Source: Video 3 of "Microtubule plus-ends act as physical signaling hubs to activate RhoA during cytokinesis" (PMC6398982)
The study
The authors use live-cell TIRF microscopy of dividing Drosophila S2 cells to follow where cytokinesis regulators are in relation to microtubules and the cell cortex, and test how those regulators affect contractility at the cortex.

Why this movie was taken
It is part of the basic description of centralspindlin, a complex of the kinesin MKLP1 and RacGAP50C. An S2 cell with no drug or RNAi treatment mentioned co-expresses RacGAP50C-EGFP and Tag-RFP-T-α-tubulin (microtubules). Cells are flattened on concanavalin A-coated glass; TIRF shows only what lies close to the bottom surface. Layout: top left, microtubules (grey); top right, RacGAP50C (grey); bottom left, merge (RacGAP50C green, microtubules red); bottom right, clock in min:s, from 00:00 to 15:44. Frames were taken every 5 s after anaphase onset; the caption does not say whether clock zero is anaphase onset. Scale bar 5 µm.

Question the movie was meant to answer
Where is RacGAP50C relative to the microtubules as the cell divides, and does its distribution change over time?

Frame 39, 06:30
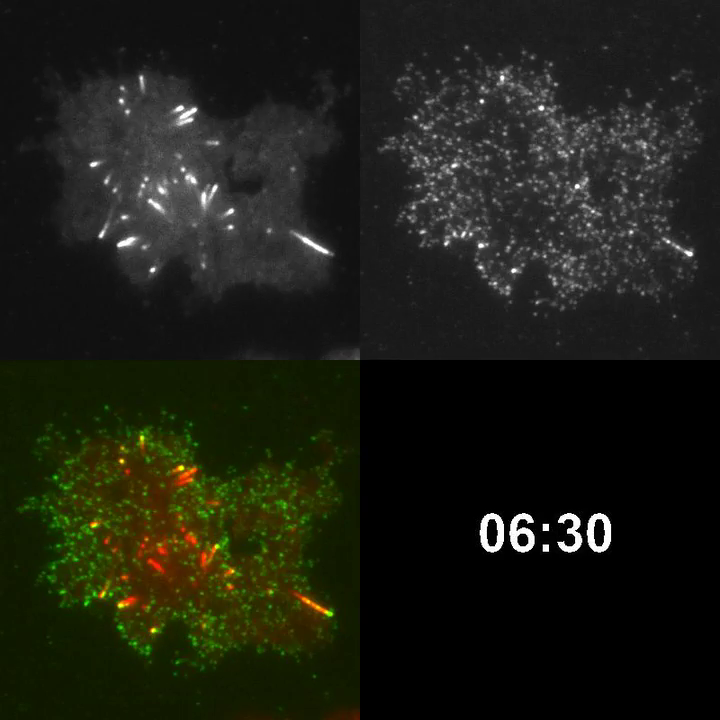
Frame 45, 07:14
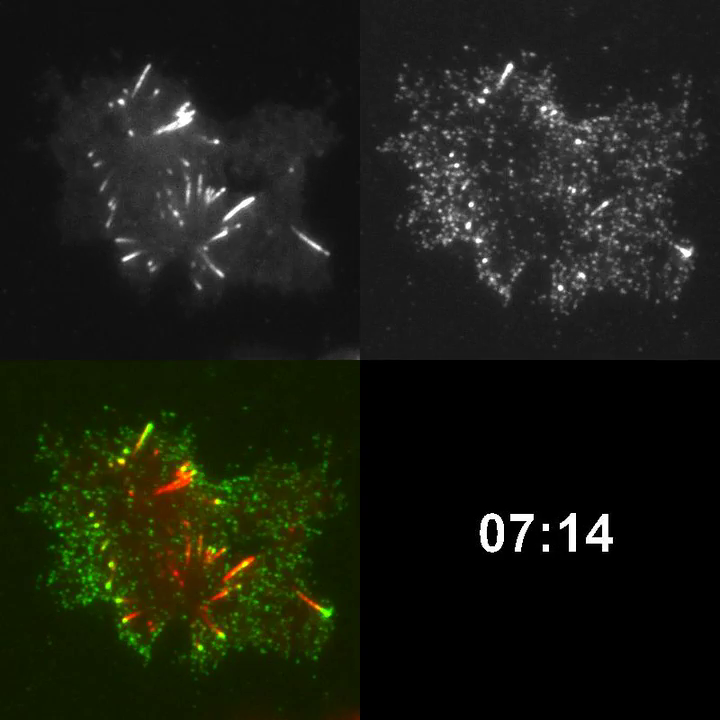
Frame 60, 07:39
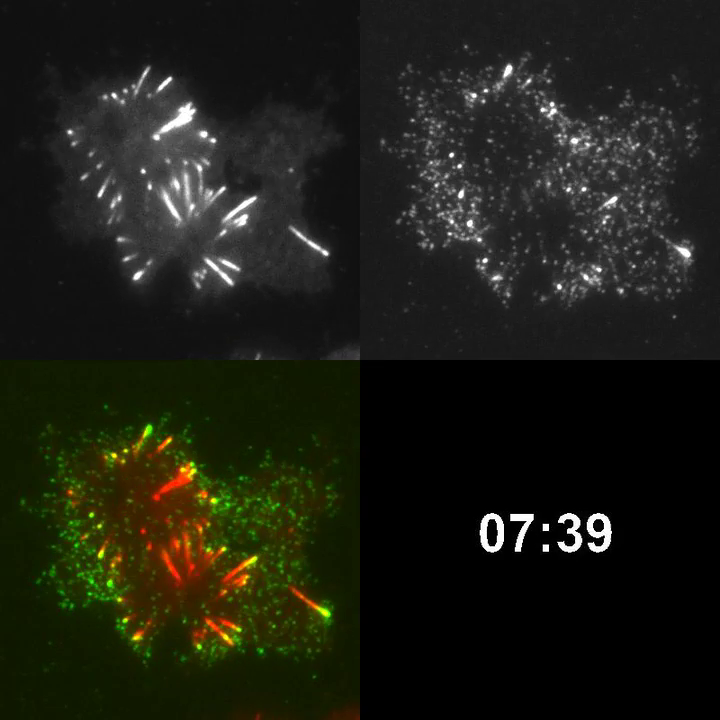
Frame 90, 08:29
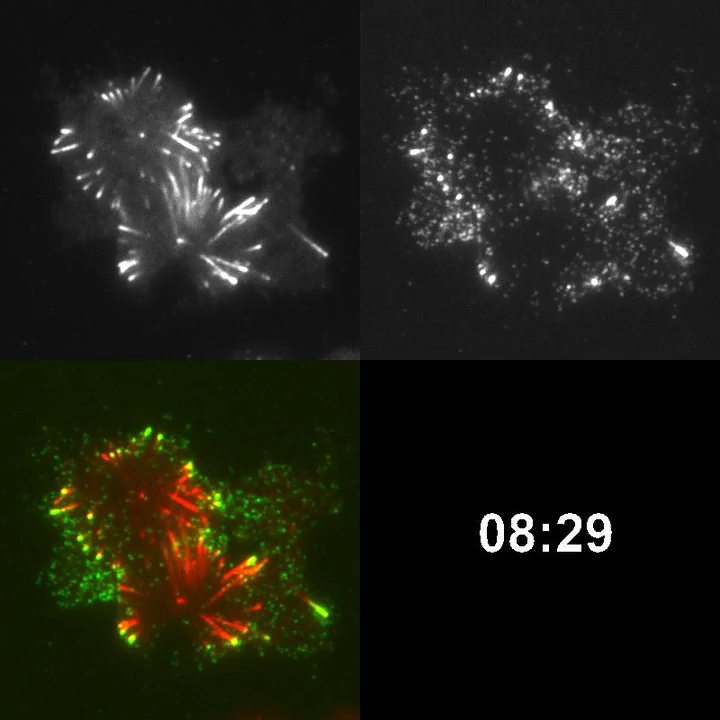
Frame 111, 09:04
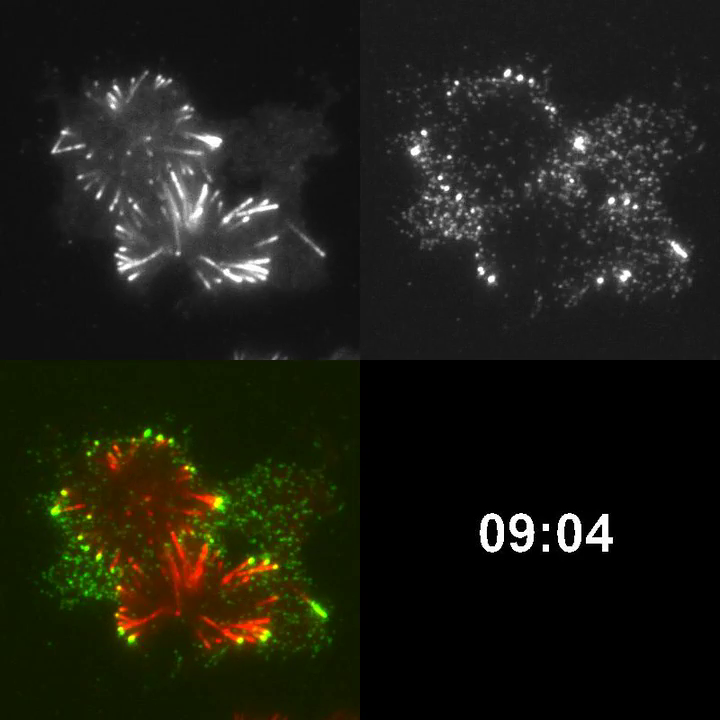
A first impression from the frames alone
RacGAP50C first caps astral tips facing every direction, then is lost from most poleward tips and kept at the equator. Seen: after about 06:30, bright RacGAP50C marks many tips, including a row on the upper aster's poleward rim that is still clear at 10:44. Between about 11:14 and 12:24 the poleward caps dim and the poleward microtubules thin, while both flanks stay bright and join into a band by 12:49. Inference: the equator may be selected by loss or failed maintenance at polar tips after general loading, and not only by targeted delivery. Selective microtubule survival, tip-specific kinase activity and outward transport with dispersal are all possible. The movie does not show whether caps dissolve before their microtubules shrink.

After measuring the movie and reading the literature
Division signal leaves polar microtubule tips, stays equatorial
In this dividing fly cell a furrow-signalling protein first caps microtubule tips pointing in all directions, then fades from most tips facing the poles but stays on those at the middle, which is what the paper itself reports for this movie.

Two limits first. Nothing here tests why polar caps go, and whether a given cap leaves before its microtubule shrinks could not be decided: aligning 35 polar cap endings showed only a slow decline in microtubule occupancy.

A dividing fly cell must place its Rho-activating machinery at its middle. The first reader saw RacGAP50C, half of centralspindlin, cap tips in all directions and then leave most poleward ones. That is there. With one image per time point, since the file shows each of 118 about three times, bleach-corrected cap signal falls to 0.26, 0.43 and 0.36 in 3 of 3 poleward zones, while the flanks stay at 1.35 and 1.10 and the interaster band rises to 2.9. Three other places outside the equator kept caps, notably a lower-right bundle and an isolated microtubule at the far right. So "most poleward tips" holds; a simple equator-only rule does not.

Do caps go merely because microtubules go? Not wholly. Among tips whose microtubule is still detected, the capped fraction drops in 2 of 3 polar zones (by 0.40 and 0.23) and not clearly in either flank. The upper-left zone went the other way at first: its tips were still 73% capped at 12:15-12:45. Top-pole microtubule signal also falls, to 0.40, so microtubule loss contributes. In Video 2 both polar rims lose MKLP1 while polar microtubule signal ends at 11.1 from 16.3 and 26.1 from 25.4, with dips between. Polar clearing completes in the one Polo-inhibited cell, Video 13, but polar microtubules decline there too, so it only weakly argues against a need for Polo. Selection by loss after general loading is thus partly supported; equatorial gain contributes as well.

The paper says this centrally: in the text and this movie's legend, in Figure 1B, apparently this cell, in Figure 2D for active RhoA, and in the Figure 6C model. It gives 2-10 min polar and over 10 min equatorial lifetimes, calls the mechanism uncharacterized and favours activity gradients. The kinase tests the reader proposed were done: Aurora B inhibition strips tips, Polo inhibition does not. Figure 5F-H supplies the negative control, with tip caps largely missing in RacGAP50C deletions. The source credits Vale et al. 2009 for the MKLP1 pattern; I could not open it.

The observation is sound and is the paper's own result. Only zone and tip numbers are added. Interest is low.

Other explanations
1. Bleaching. Against: zones share illumination yet diverge about 3-5 fold at most comparisons. Under 3%.
2. Polar microtubules lost first, caps secondarily. For: top-pole microtubule signal falls to 0.40 and lower-left to 0.76; upper-left rises to 1.35 but its tips were still 73% capped then, and its microtubules vanish by about 13:30-14:30; occupancy behind polar caps drifts 0.77 to 0.40 across cap end. Against: tip-conditional cap loss in 2 of 3 zones, capless bright ends, Video 2. Sufficient alone about 15%; a contributor, likely.
3. Loss of TIRF contact. Against: polar red ends stay bright in the same field. About 5%; not excluded for single tips.
4. Outward transport with dispersal or equatorial capture. For: middle band rises; green puncta clear from the aster areas. No tip-to-equator movement was tracked. About 20% as contributor.
5. Polo activity needed for polar release. Against, 1 of 1 inhibited cell: with BI 2536 present, northeast polar caps fall 7.4 to 0.1 and southwest 7.8 to 0.3. Weakening this: northeast microtubules also fall 32.5 to 5.8, southwest fall 16.4 to 12.8 then 6.7, southeast equatorial caps fall 44 to 26, and northeast clearing began around wash-in. About 15%.

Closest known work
PMC6398982 (source; opened in passages): same protein, apparently the same cell, same general loading, polar loss and equatorial retention, same open question. Left over: only zone- and tip-level numbers with bleach correction. It credits Vale et al. 2009 for the MKLP1 pattern in S2 cells; my search did not return that paper, so it is known to me only through the source. PMC8065111 (astral CLIP170 and polar actin) and PMC7401816 (dynein removal of polar myosin) seen in search only, not opened: polar relaxation by other molecules.

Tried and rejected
Angle-binned tip detection: fragments inside asters counted as tips, and lost and persistent caps were mixed, so it separated poorly; upper polar tips read 0.76 capped early, 0.80 at 11:45-12:15, 0.48 at 12:15-12:45, 0.17 at the end, while equatorial tips also fell, 0.57 to 0.37 (uncorrected). Replaced by fixed zones and zone-restricted, bleach-corrected tips, where the upper-left zone went against cap-before-microtubule loss. Event alignment at polar cap ends (n=35): occupancy 0.51 at the end, 0.60 a step later, on a slow decline; gives no order. Polo movie not measured because Polo later coats whole microtubules. Acute Aurora B inhibition movies were not opened; the paper's result was read.

